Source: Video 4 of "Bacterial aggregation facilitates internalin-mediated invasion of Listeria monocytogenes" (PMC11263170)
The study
The authors use live-cell microscopy to follow Listeria monocytogenes around and inside human cells, and ask how the bacteria's behaviour outside host cells relates to invasion. They also film bacteria without host cells, in fresh tissue culture medium or in spent medium taken from HeLa cultures.

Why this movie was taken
It is the fresh-medium condition, the comparison for spent medium. Wild-type background bacteria (EGDe::InlA m) were added at 1.0 x 10^7 CFU/ml to fresh serum-free DMEM at 37°C; no host cells are present. Red is dsRed, expressed constitutively from a plasmid; green is GFP driven by the actA promoter, a reporter of PrfA-regulated virulence gene expression. Both are overlaid on grey brightfield. Single panel, although the caption says "(bottom)". The methods describe confocal z-stacks of 4 slices. The printed clock runs from 00:00:00 to 01:59:10 (read as h:min:s), about 50 s per frame over 144 frames; the methods state 15 s intervals. Scale bar 20 µm.

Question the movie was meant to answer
Over about 2 h in fresh medium, how are the bacteria arranged relative to one another, and does the actA reporter signal change?

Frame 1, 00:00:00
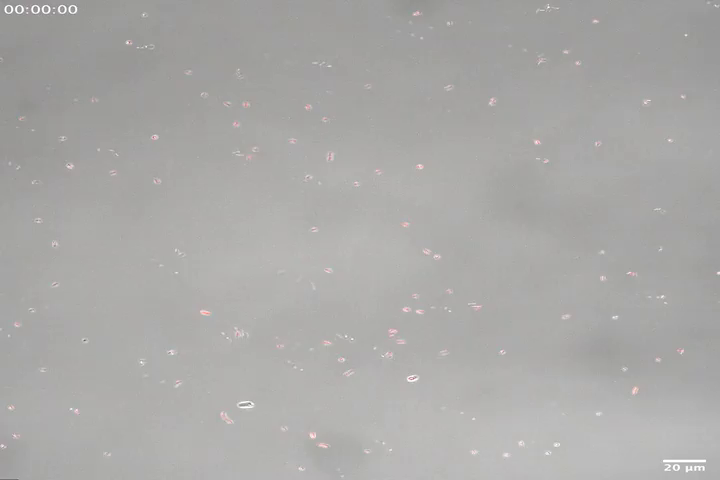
Free-living Listeria monocytogenes are dispersed in fresh serum-free medium, with no host cell to bind or enter. This strain carries a modified InlA, the surface invasin that engages E-cadherin on host cells, but here it has no host receptor to meet. From other work, PrfA, the master virulence activator, stays weakly active outside cells and becomes fully active in the host cytosol, where glutathione binds it. It then drives genes including actA, whose product recruits host actin for movement and also links bacteria to one another through direct ActA-ActA contact (PMC3561219). GFP from the actA promoter therefore reports PrfA output, while constitutive dsRed marks the bacteria whatever their virulence state. The experiment asks whether fresh medium alone changes either the grouping of the bacteria or this reporter.

At the start, most bacteria are single short rods or pairs, many probably dividing or recently divided, separated by many cell lengths, with only a few loose groups. Many carry faint dsRed and none shows clear GFP, so the actA promoter appears to be at or below detection. Some bacteria lack visible dsRed, perhaps through focus, weak expression or plasmid loss. Many outlines are single and clean, as expected of cells already resting near the dish floor, while several are repeated and offset, suggesting cells that drift or swim between exposures.

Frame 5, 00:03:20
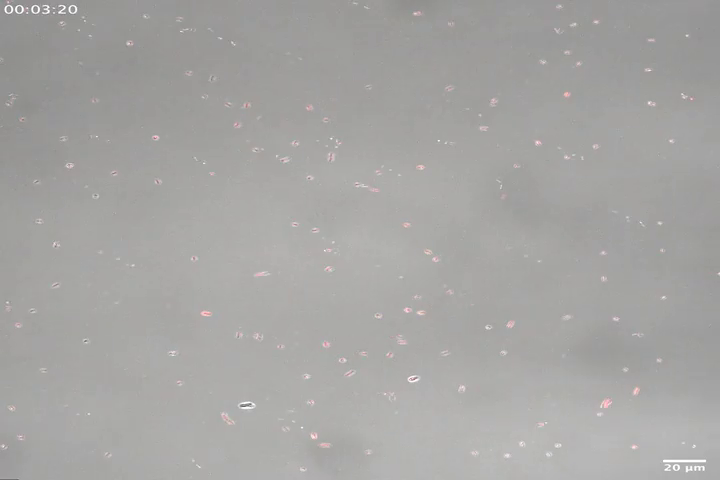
The bacteria divide into two groups: those resting on or near the dish floor and those still mobile in the liquid. Many rods hold the same position and orientation throughout, so part of the population had settled before filming began. Between them, other bacteria appear as strings of displaced outlines that change place or vanish within 50 s, which fits movement through the focal slices during an exposure. A few newcomers stay: a dsRed-bearing rod or pair and a neighbour arrive in open space by 00:00:50 and are still there at 00:03:20. Sedimentation followed by weak attachment probably explains this. Other work shows that MogR represses flagellar genes at 37°C, favouring passive drift (PMC3150276), but flagella made earlier could still drive swimming.

A bright dsRed-positive group or moving cell also arrives and shifts orientation, but these arrivals do not build larger clusters. The bacteria remain scattered, with no clear actA-promoter GFP, so there is no detectable PrfA response yet.

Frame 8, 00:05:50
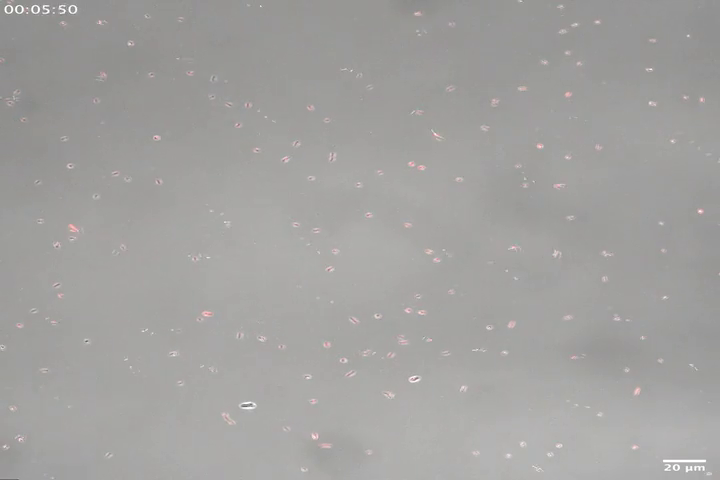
The bacteria are still settling onto the dish floor one by one, so the resident layer slowly becomes more crowded without forming clumps. A dsRed-positive rod comes to rest by 00:05:00 about 5 µm from a similar resident and stays through 00:05:50. Other singles also take new positions in open space by 00:05:00 and hold them. Gravity plus weak, nonspecific adhesion to the dish could explain this, and the close neighbours probably landed near each other by chance, since a gap remains between them.

Settling is not the fate of every arrival. The bright dsRed-positive group noted earlier shifts by 00:04:10 and is gone from that spot by 00:05:00, so it was a passing visitor. Other bright cells also come and go within a frame or two, still fitting either drift or flagellar swimming. No clear actA-promoter GFP appears, giving no evidence yet of PrfA activation in fresh medium.

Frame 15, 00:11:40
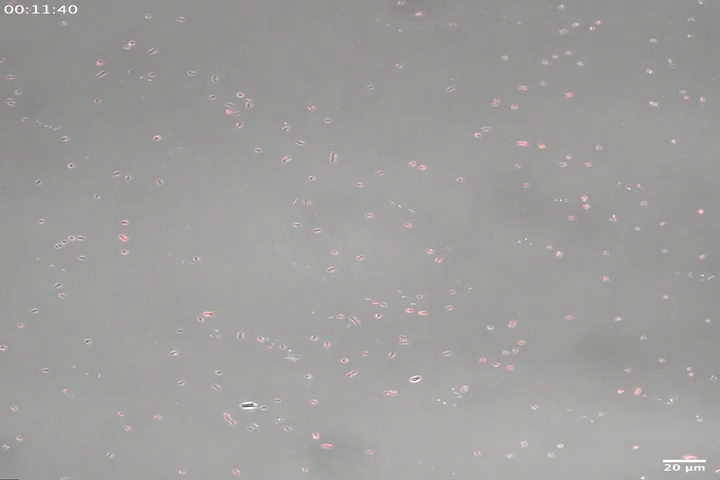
The bacteria keep settling, and a slow current now looks more likely than swimming as what carries the brightest arrivals. Three bright dsRed-positive rods or small groups, in different parts of the field, all travel in the same direction. By position and brightness, one covers about 40 µm between 00:05:50 and 00:07:30 and then stays. Another covers about 23 µm and parks beside other residents by 00:07:30, and a third halts by about 00:10:50. Their shared heading and speed of roughly 0.2 to 0.7 µm/s suggest bulk flow in the medium. Flagellar swimming is typically much faster, though some other mobile cells may still swim.

Settlement also makes some patches denser. Between 00:07:30 and 00:11:40, about half a dozen rods land one by one within some 20 µm of each other, yet most keep visible gaps, so this is a neighbourhood rather than a clump. Arrivals explain the rise better than division, because six minutes is far shorter than a Listeria generation. No actA-promoter GFP is evident.

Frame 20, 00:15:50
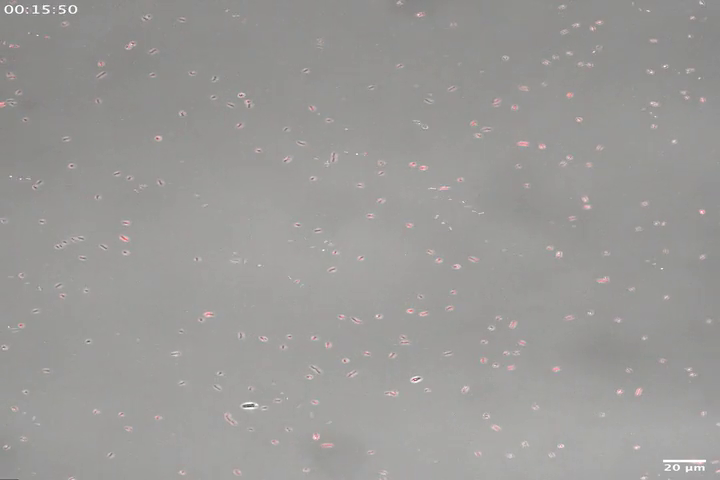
The bacteria continue to land singly, and meeting other cells does little to stop them. By position and brightness, one dsRed-positive rod or small group travels roughly 90 µm from 00:11:40 to 00:15:00, about 0.45 µm/s, straight through the denser neighbourhood of residents, then parks in open space and is still there at 00:15:50. A second probable traveller takes a similar heading past settled cells from 00:13:20 and is still moving. Both support slow bulk flow over self-propulsion. Residents hold their places, so even weak attachment probably resists this flow.

Two dsRed-positive rods also settle beside an existing pair by 00:14:10, and a few singles land elsewhere. The new rods stop roughly 8 µm from their nearest neighbours, too far for body contact, so chance landing explains the pattern better than bacteria sticking together. Crowding is therefore rising without clear aggregation. With no actA-promoter GFP detectable, any ActA made at this stage is probably too scarce to link cells, although that link is not tested here.

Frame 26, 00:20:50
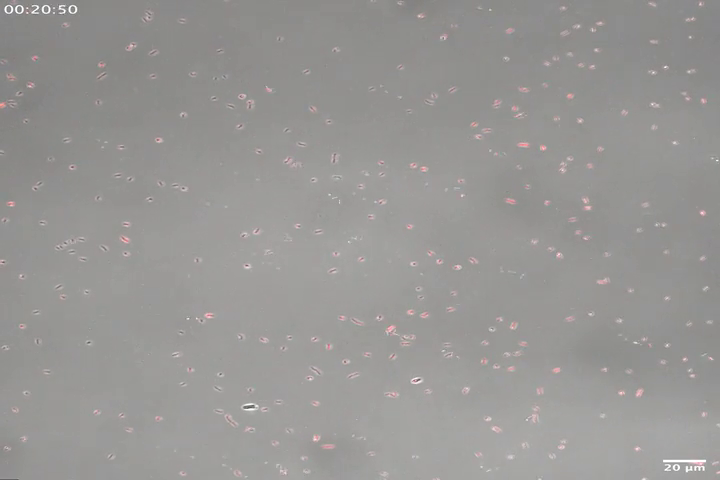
The bacteria continue to be carried by a slow current and to drop out one by one, and this interval brings one encounter worth following. The traveller still moving at 00:15:50 covers about 24 µm in the next 50 s, parks by 00:17:30 in fairly open space, and holds there, which supports drift followed by weak attachment. Single rods also settle by 00:17:30 and 00:19:10 and stay. One lies about 4 µm from a resident with a gap still visible, so the spacing still looks like chance landing.

A bright dsRed-positive body, probably a small group, takes the same heading from 00:19:10. It slows from about 0.45 to 0.2 µm/s as it comes within several µm of a resident cluster. Surface drag, cell contact or uneven flow could each slow it, and one frame beside the residents does not show adhesion. Without clear actA-promoter GFP, nothing ties this meeting to PrfA activation or ActA.

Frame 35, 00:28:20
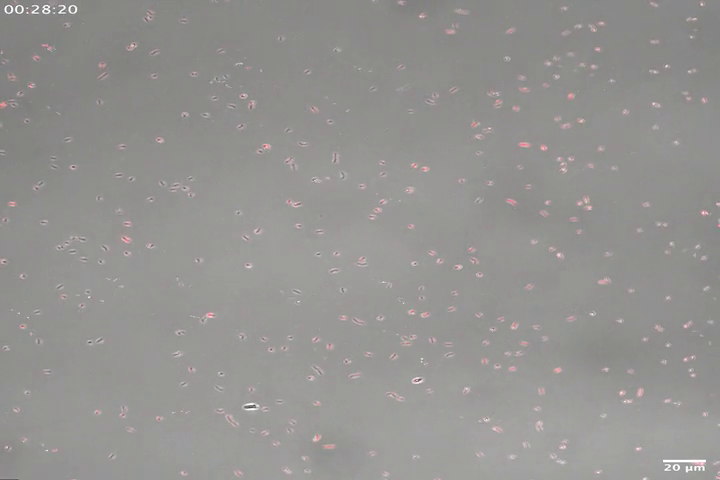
The bacteria still arrive singly, and a few come to rest beside residents, about as often as random landing on a filling floor would give. The bright dsRed-positive traveller did not stick. It passed the resident cluster at about 0.4 µm/s and was well beyond it by 00:23:20, so its slowing was not lasting adhesion.

Other encounters last. A rod lands between two residents by 00:21:40, making a row of three, narrowly spaced, that holds to 00:28:20. A bright dsRed-positive body parks beside a resident by 00:25:00, and by 00:25:50 another rod lies against its neighbour; both pairings persist. A few patches elsewhere also gain members.

Small contacts are therefore forming, but recruitment is not needed to explain them. Of roughly 260 newcomers so far, about 11% stop within 4 µm of a resident, the same share as for random points on the free floor. Settled cells also stay put: almost none leaves its place. Weak attachment to the dish, with little attraction between cells, fits both facts. Without convincing actA-promoter GFP, these contacts do not appear to require detectable PrfA induction.

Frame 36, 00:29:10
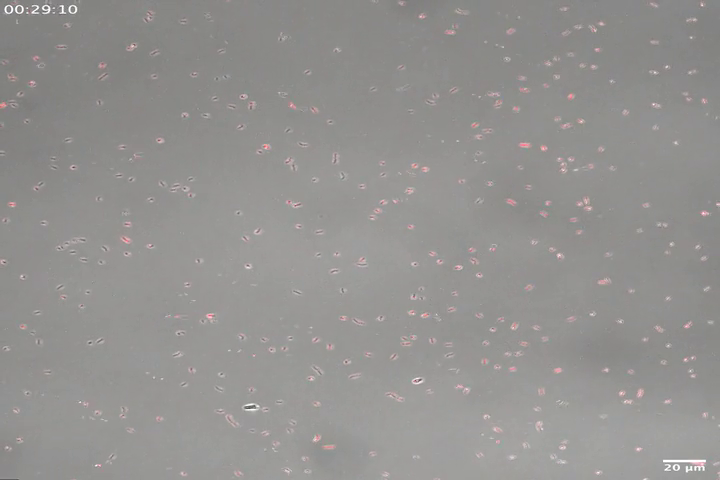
The dish floor takes in bacteria without giving them back, while a separate drifting pool keeps passing over it. Several drifting cells seen as strings of offset outlines beside settled rods at 00:28:20 are gone by 00:29:10, while the rods they passed hold the same place and orientation and no settled cell is seen to leave. Attachment to the dish is therefore durable on this scale, but passing close to a resident does not guarantee capture. If cell surfaces were strongly sticky, near passes should more often end in pairing, so any cell-to-cell adhesion is probably weak or needs closer contact.

A few newcomers appear. A bright dsRed-positive body lies roughly 10 µm from a resident rod, another dsRed-positive rod lies about 6 µm from a row of three residents, and a few singles occupy open space. One frame cannot show whether they have settled or are passing. The earlier contacts persist without obvious growth, and no clear actA-promoter GFP appears, so grouping remains slight and PrfA output stays below detection.

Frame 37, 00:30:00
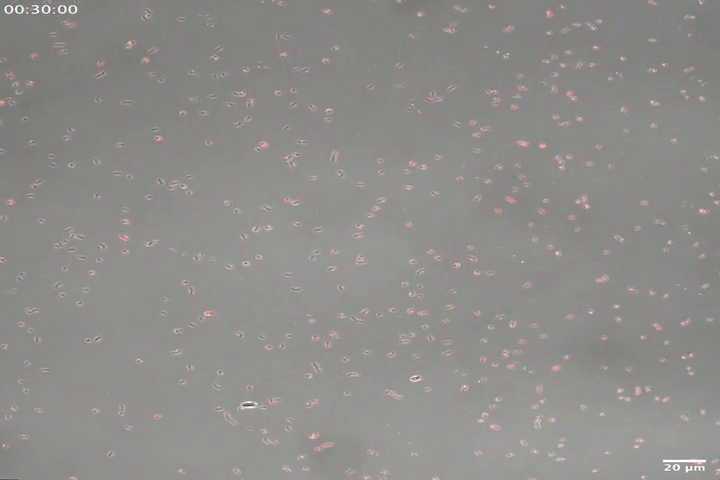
The settled layer steps up all at once here, which points to time missing from the recording rather than a sudden rain of bacteria. About 70 new resting rods appear across the whole field in one nominal 50 s step, against some six or seven per step shortly before, and no resident is lost. At the same instant all residents shift together by about 1.5 µm and the brightfield dims, as if acquisition had been paused and restarted. At the preceding settling rate, 70 arrivals would need roughly nine minutes, so the printed clock probably omits a gap of about that length. A disturbance that brought many floating cells down at once is possible but less likely.

Nearly all residents otherwise keep their spacing and orientation, so the layer survived whatever happened. The newcomers lie through open space as well as near neighbours; one is about 6 µm from a resident, and another about 4 to 5 µm from a small dsRed-positive group. Existing contacts persist without fusing into larger ones. actA-promoter GFP is not convincingly visible, so the added crowding brings no detectable PrfA response.

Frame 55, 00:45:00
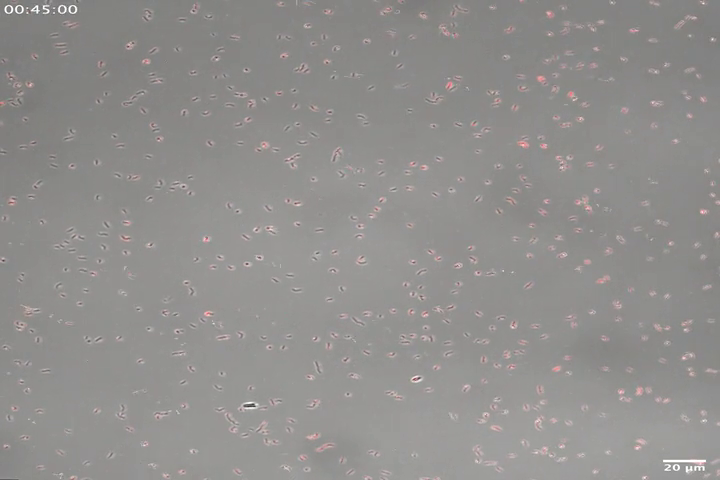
The bacteria keep sedimenting over this quarter of an hour, and the residents themselves begin to grow. Settled rods followed in place lengthen gradually, several from about 2 µm near 00:32:30 to 2.5 to 3 µm by 00:40:50, and neighbouring rods do the same without gaining a visible partner. Elongation in nutrient medium explains this best; slightly crisper focus may add a little to the apparent length. New rods fill open gaps at roughly half a dozen per frame, while nearly all residents hold their places, so the floor becomes a crowded but mostly scattered layer.

Whether a drifter stops near residents varies. One bright dsRed-positive body, in transit at 00:35:00, stops within 10 µm of a small row of rods in the next frame and stays through 00:45:00. Another, present at 00:32:30, is gone by 00:35:00. A few local groups gain members, including a short, loosely aligned row, but none becomes a large aggregate. The spacing still fits chance landing on a fuller floor.

Mixed tints in some groups fluctuate without a sustained rise across the population, so crowding and contact still bring no convincing actA-promoter response. PrfA probably remains weakly active.

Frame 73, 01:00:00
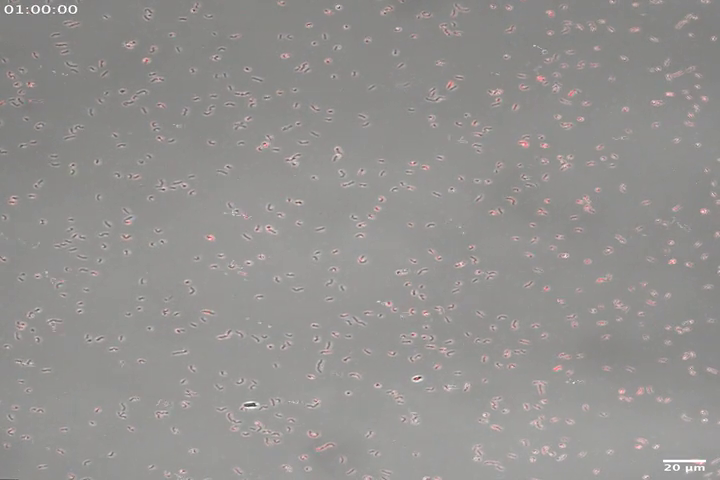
The bacteria now add biomass in two ways: they keep landing, and residents are growing where they sit. Single rods followed in place since about 00:32:30 have lengthened gradually from roughly 2 µm to 3 to 4 µm by 01:00:00, and several bend in the middle into arcs or V-shapes. The gradual change, rod by rod and across the field, fits elongation and septation better than newcomers landing end to end or a focus change, and cells already on the floor in the first half hour lengthen too. Other work shows that Listeria daughters stay joined until secreted autolysins cut the shared wall (PMC4517056), which could produce the hinge. No rod is yet seen to come apart. Sedimentation is therefore no longer the only source of crowding.

Arrivals still end differently. A dsRed-positive rod appears within a few µm of a resident by 00:52:30 and stays; another settles about 8 µm from its neighbour by 00:55:00. Existing small dsRed-positive groups keep their places with little growth, so bacteria still do not gather into large aggregates. actA-promoter GFP shows no sustained population-wide rise, giving no evidence that contact or growth activates PrfA.

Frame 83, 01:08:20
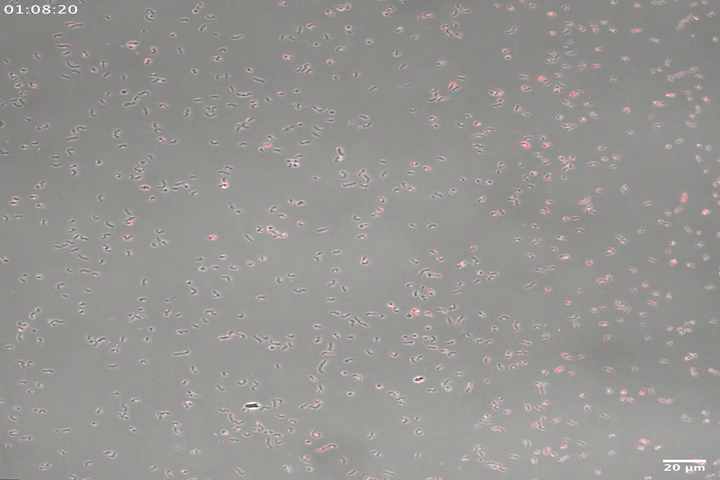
The bacteria are still being delivered by the slow current, and whether a drifter stops beside residents remains variable. A bright dsRed-positive body moves along a row of settled rods from 01:05:50, at roughly 0.2 µm/s, without stopping there. By 01:08:20 it is beside another small group, but one frame cannot show attachment. Two others do appear to park by 01:05:50 and hold: one among residents in a dense patch, the other in more open space after moving about 13 µm. Contact can therefore last but is not assured, which fits weak adhesion or local slowing of flow near the floor.

A few singles also settle, while many bent or V-shaped pairs keep their places, consistent with daughters remaining joined, though no separation can be followed. One dsRed-positive rod shows a weak mixed tint from 01:01:40 onward. This could be low GFP or overlap with a neighbour, and it does not spread through the population, so there is still no convincing population-wide actA-promoter response.

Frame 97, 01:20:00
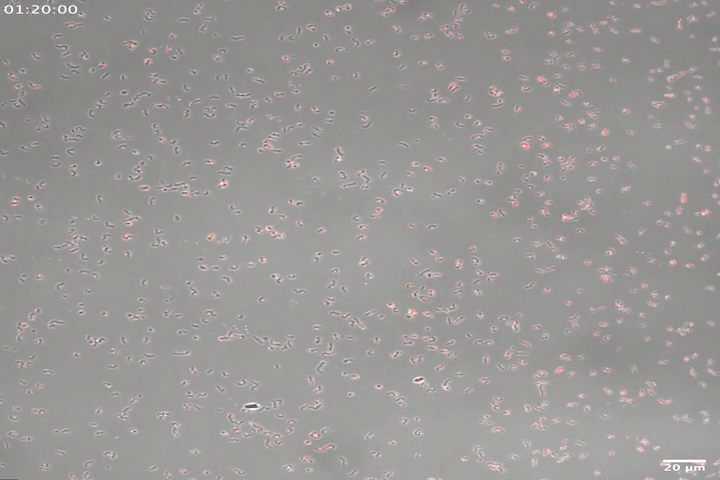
The bacteria fill out their small groups in two ways, by single arrivals and by growth of rods already in place, and still not by merging. Rods followed on the floor have now roughly doubled, from about 2 µm near 00:32:30 to about 4 µm, and many are arcs or V-shapes, as expected of joined daughters. Neighbours therefore grow towards one another, and multi-cell groups take up a larger share of the layer than at 01:00:00.

The slow current still delivers cells. One bright dsRed-positive body, smeared along its path at 01:12:30, moves about 20 µm and by 01:14:10 sits at the edge of a loose resident group, where it stays to 01:20:00. The body that reached a small group beyond the long row at 01:08:20 has also stayed, so both were retained, through weak adhesion or slower flow near the floor. A long rod also lands in open space by 01:10:00 and holds, so neighbours are not needed for settling. Other cells pass as strings of outlines and are soon gone.

One resident dsRed-positive group looks more mixed in tint at 01:18:20 and 01:20:00. This could be slight actA-promoter GFP or signal overlap; without a spread to other cells, it does not show general PrfA activation.

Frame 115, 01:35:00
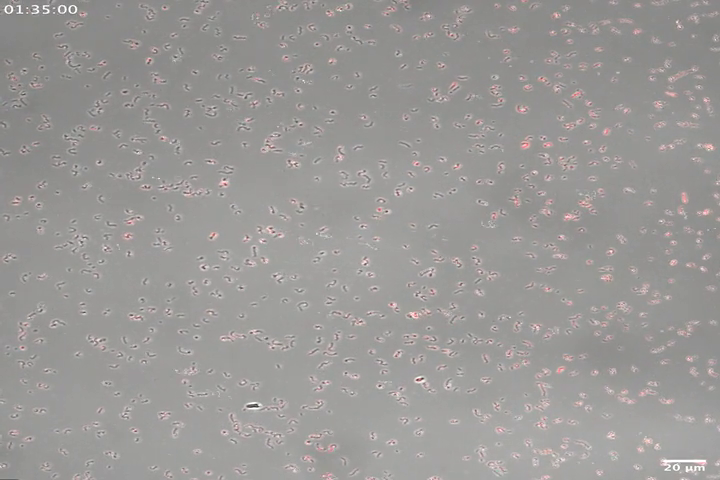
The bacteria now complete division on the floor, and some daughters leave it. In at least four places a resident that had lengthened and bent into an arc or V hinges and, within one or two frames, loses about half of itself while a short rod stays behind: around 01:21:40, 01:24:10, 01:25:50 and 01:33:20. One of these had been a single short rod in the first half hour, which makes septation and release the best reading. The freed daughters are no longer held at that spot, so growth probably returns bacteria to the drifting pool. Most other bent pairs stay joined in place.

Landing continues. A bright dsRed-positive body moves about 18 µm between 01:22:30 and 01:23:20, stops by 01:24:10 about 7 µm from the nearest rod, and holds through 01:35:00. A long rod or end-to-end pair also lands beside another loose group by 01:22:30, and one small group in a crowded patch looks fuller from about the same time. Groups grow cell by cell, without joining into compact aggregates.

The group whose mixed tint hinted at actA-promoter GFP looks mainly dsRed-positive from 01:25:00 to 01:32:30, then mixed again. GFP is usually stable, so real accumulation should persist; focus, overlap or colour encoding is likelier. PrfA therefore still shows no convincing induction.

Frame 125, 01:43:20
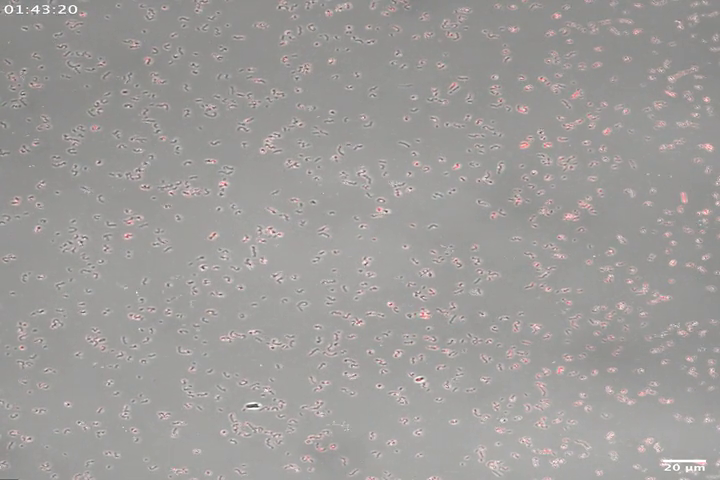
The bacteria go on settling singly into an already crowded layer, and the larger arrangement barely changes. A dsRed-positive rod lands about 8 µm from a resident pair by 01:37:30 and holds through 01:43:20, again too far apart for cell contact to have stopped it. Another dsRed-positive body appears just outside the long resident row at 01:40:50 and is gone from that spot 50 s later. It probably drifted on: a body about 35 µm upstream one frame earlier may be the same one, and the dsRed-positive rod now visible in the row was already there at 01:40:50, so it is a different cell.

The row keeps its shape, and the bright body just beyond its end has been in place since 01:08:20, about 35 minutes, which supports lasting retention by weak adhesion or the dish surface. Most bent and paired rods also stay joined where they are, still lengthening slightly, so division continues to add cells alongside a slowing rate of arrival.

Mixed tints stay confined to a few dsRed-positive groups without spreading. More than an hour and a half in fresh medium, with close neighbours, has therefore produced no convincing PrfA induction or compact aggregation.

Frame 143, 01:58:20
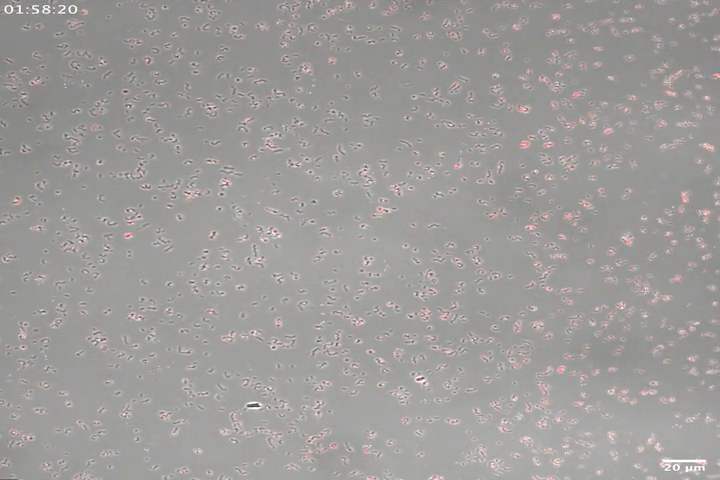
The bacteria approach two hours on the clock as a crowded layer of singles, pairs and small loose groups, fed by fewer arrivals and by division in place. Beside one resident, a moving dsRed-positive cluster stops by 01:55:50 and is still there at 01:58:20, and the long row looks fuller at one end from about 01:50:50. Another resident, curled into an arc, loses about half of itself around 01:55:00 and leaves one short rod, which fits a daughter separating and drifting off.

Retention also has limits for whole bodies. The bright dsRed-positive body that had parked in a dense patch at 01:05:50 fades from it by about 01:45:00, after some 38 minutes, while the rods beside it stay. It most likely detached, perhaps after its cells divided, although tilting out of focus could contribute. Attachment is therefore durable but reversible. Most neighbours keep their spacing, arguing against strong mutual adhesion.

One small group takes on a mixed tint by 01:50:50 and keeps it to 01:58:20. Weak actA-promoter GFP is possible, but so is signal overlap, and surrounding bacteria do not follow. Fresh medium therefore brings no convincing population-wide PrfA induction; whether ActA limits aggregation here remains untested.

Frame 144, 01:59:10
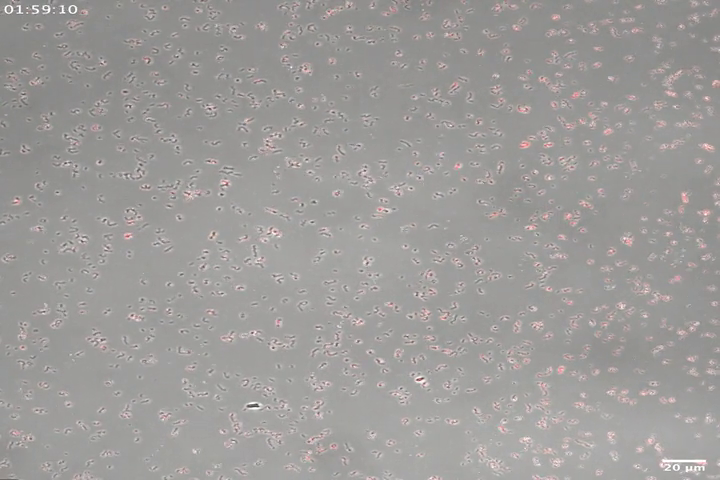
The bacteria end the movie as they have been for most of it, with a retained layer on the dish floor and a small pool still passing over it. Nearly all singles, bent pairs and small groups, including the long row, keep their places and spacing over these 50 s. One rod newly lies in a gap about 5 µm from a bright dsRed-positive resident, but with no later frame its settling cannot be confirmed. Strings of outlines seen at 01:58:20 are gone and others appear among different residents, so cells still drift or swim past without being captured.

Faint tinted specks follow one such string and are probably a mobile cell caught at different positions between exposures rather than actA-promoter GFP. No resident's GFP clearly rises. Two hours in fresh medium therefore leave the bacteria crowded, many in loose touching groups but none in compact aggregates, with PrfA output near or below detection. Whether low ActA explains the loose grouping would need the spent-medium comparison and an actA mutant.

